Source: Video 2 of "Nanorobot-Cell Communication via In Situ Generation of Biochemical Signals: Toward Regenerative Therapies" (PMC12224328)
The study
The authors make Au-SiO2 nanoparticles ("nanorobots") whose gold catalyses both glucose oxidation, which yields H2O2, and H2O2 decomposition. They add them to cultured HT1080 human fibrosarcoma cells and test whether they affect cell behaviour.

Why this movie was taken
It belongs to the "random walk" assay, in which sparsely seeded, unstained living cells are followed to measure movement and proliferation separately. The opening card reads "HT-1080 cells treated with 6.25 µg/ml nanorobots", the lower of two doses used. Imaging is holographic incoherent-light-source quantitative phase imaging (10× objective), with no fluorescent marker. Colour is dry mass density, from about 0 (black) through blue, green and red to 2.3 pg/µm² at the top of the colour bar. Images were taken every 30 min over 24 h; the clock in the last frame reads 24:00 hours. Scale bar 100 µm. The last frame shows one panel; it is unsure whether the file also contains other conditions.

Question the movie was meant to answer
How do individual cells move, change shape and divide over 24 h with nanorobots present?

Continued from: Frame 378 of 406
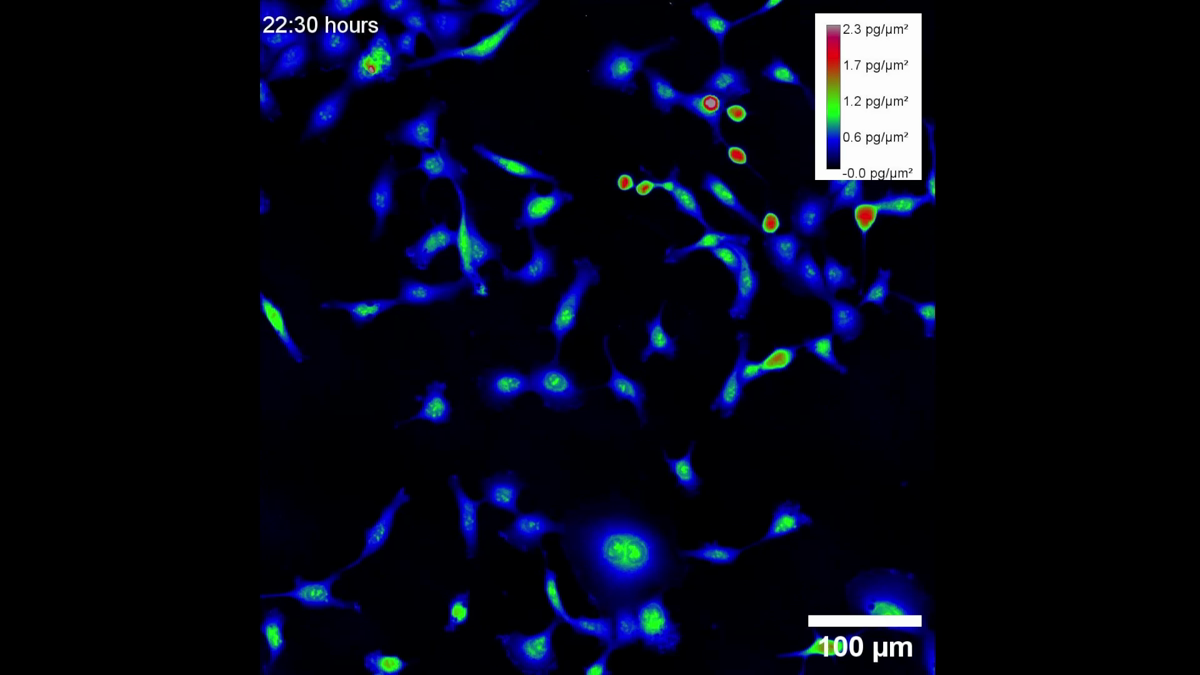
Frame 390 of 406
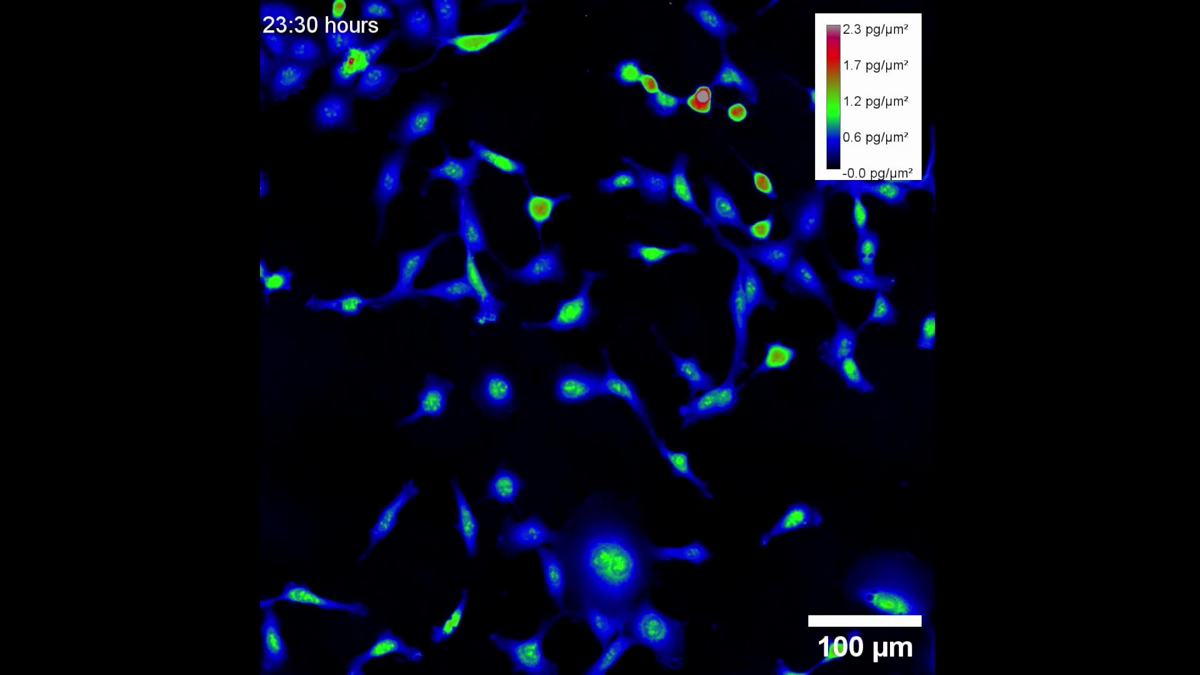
HT1080 cells finish the pending divisions, and some slow daughters regain polarity. The anchored teardrop was mitotic: by 23:00 two cells lie about 50 µm apart along the line of its former fibre, again fitting retraction fibres as respreading tracks. The two bodies from the armed cell flatten within 30 min. An upper cell, spread at 22:30, is a sphere at 23:00 and two unequally thick bodies by 23:30. Cells at the left and bottom edges probably divide too, though the frame edge and scale bar hide parts.

Two of the four compact bodies now thin to about 1.4-1.5 pg/µm² and grow corners or a tail; one shifts about 30 µm. This favours delayed re-adhesion over death for them. The third stays round. The fourth stays near 2.3 while the spread cell beneath it contracts, leaving engulfment, shared rounding or damage open.

The large flat cell keeps two nuclear profiles, each with its own nucleoli, although the denser band between them blurs by 23:30. Two nuclei therefore remain likelier than one folded nucleus.

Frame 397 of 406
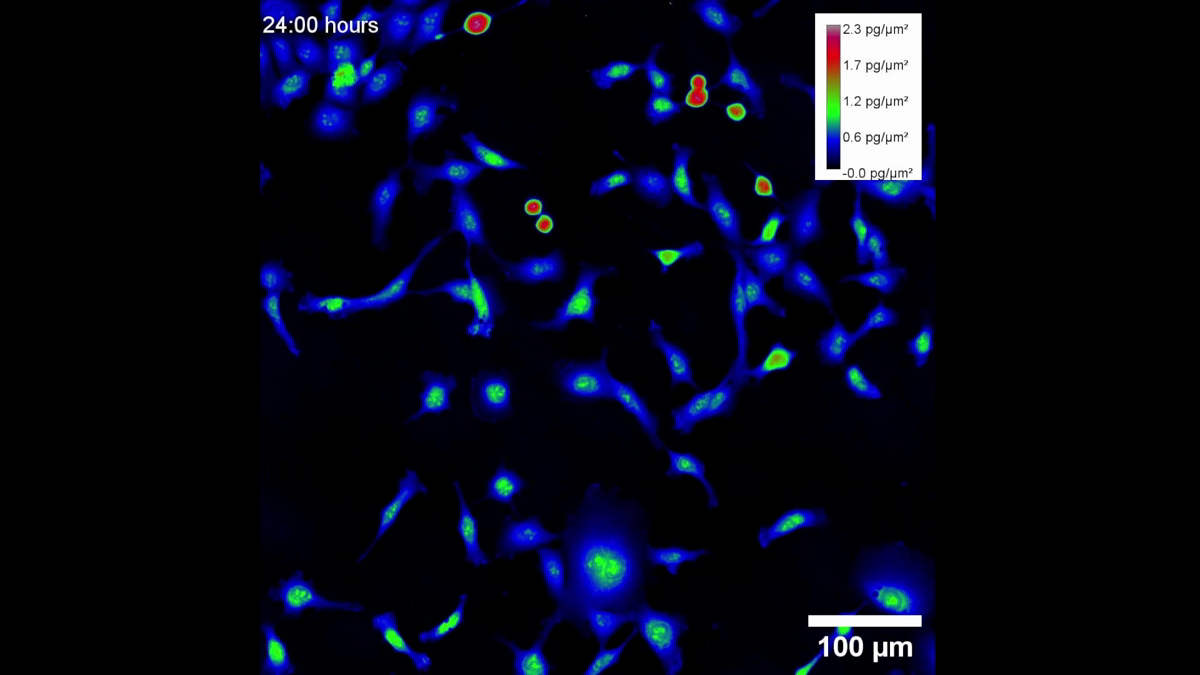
HT1080 cells are still dividing at 24 h. The compact cell with several arms is replaced within one sample by two touching spheres above 1.7 pg/µm², so it probably rounded and finished cytokinesis only minutes ago. The elongated upper cell rounds up to about 2 pg/µm², probably entering mitosis.

The fourth compact body and the contracted cell beneath it now sit as two dense lobes, and the 2.3 peak is gone. Their overlap had probably summed their mass, which makes engulfment less likely; mitosis of the larger lobe or shared damage remains open. Of the other three slow bodies, one flattens into a spindle, one stays round, and the tailed one thickens again, so recovery is uneven.

The newest upper daughters flatten and separate to about 40 µm, and the left-edge cell becomes two spread cells, supporting division there.

More than 70 cells now occupy a field that began with about two dozen, reflecting division and perhaps immigration. This dose permits growth; only untreated cells can show whether it alters the rate.

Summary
HT1080 cells alternate between crawling and dividing. Probably driven by actin protrusion, a thin lamella advances, and the cell draws out a rear tail that releases, so the body shortens and thickens. Entering mitosis, the cell gathers its mass into a sphere above about 1.7 pg/µm², furrows, and respreads as two daughters that usually crawl apart.

This cycle begins within 2.5 h and is still running at 24:00. A clear case near 9:00-10:00 goes from sphere to spreading daughters in about an hour. Divisions are frequent near 8:30, 17:00-18:30 and 19:30-21:30, when more cells are also present. Contacts form and break throughout, so cells scatter even as the field fills from about two dozen cells to more than 70, by division and perhaps immigration. Total dry mass in view also triples, from about 7 to 22 ng, so mass per cell stays near 0.3 ng and growth keeps pace with cell number. Late on, several dense bodies at upper right respread slowly or not at all. The added particles probably contact the cells, but no marker shows particles, peroxide or signalling.

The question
The movie answers partly. It shows clearly that at 6.25 µg/ml individual cells keep moving, changing shape and dividing for 24 h. Frames 138-204 show early division and tail release, 228 a full mitosis, 312-348 repeated late mitoses, and 397 new daughters at 24:00. Compact cells often re-extend, so compaction alone marks neither mitosis nor damage. Movement ranges from shifts of tens of micrometres per hour to almost none.

It cannot show whether nanorobots change speed, persistence or division rate, because the frames show one dose and no untreated cells. Sampling every 30 min also hides brief mitotic stages and some lineages, and overlapping cells can mimic one very dense cell.

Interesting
1. The large flat cell has two nuclei from the first frame and never divides. Its nuclear region drifts about 125 µm after 8:00, and the mass within 25 µm of its centre grows from about 760 to 1040 pg. It is probably a polyploid product of an earlier failed division; senescence is possible, since senescent mesenchymal stem cells are also larger, heavier and slower (PMC12523980). I am fairly sure of the two nuclei, unsure why it does not divide. DNA content, p21 and β-galactosidase staining would test this.

2. Some upper-right daughters stay dense for hours after 20:00, whereas others respread within one. Two that can be measured alone hold or gain mass (about 220-235 pg at 21:00, 240-265 pg at 24:00), which argues against lysis. An older pair from 18:00 ends as one body of about 390 pg, close to its mother's mass, so the sisters either overlap or have fused back. Delayed adhesion, particle load or damage could explain the delay. Labelled particles, a peroxide sensor, a death dye, a membrane marker and untreated controls would separate these.

3. Daughters sometimes respread along the mother's former arms or fibre (17:00-18:00, 22:30-23:00). In other cells retraction fibres orient division and guide respreading, but oncogenic Ras can sever them (PMC7614879), and HT1080 carries mutant N-ras (PMC1968724). So these cells may keep enough fibres to remember their shape. Confidence is moderate from few cases. Imaging actin and spindles every minute, with micropatterned or laser-cut fibres, would test it.

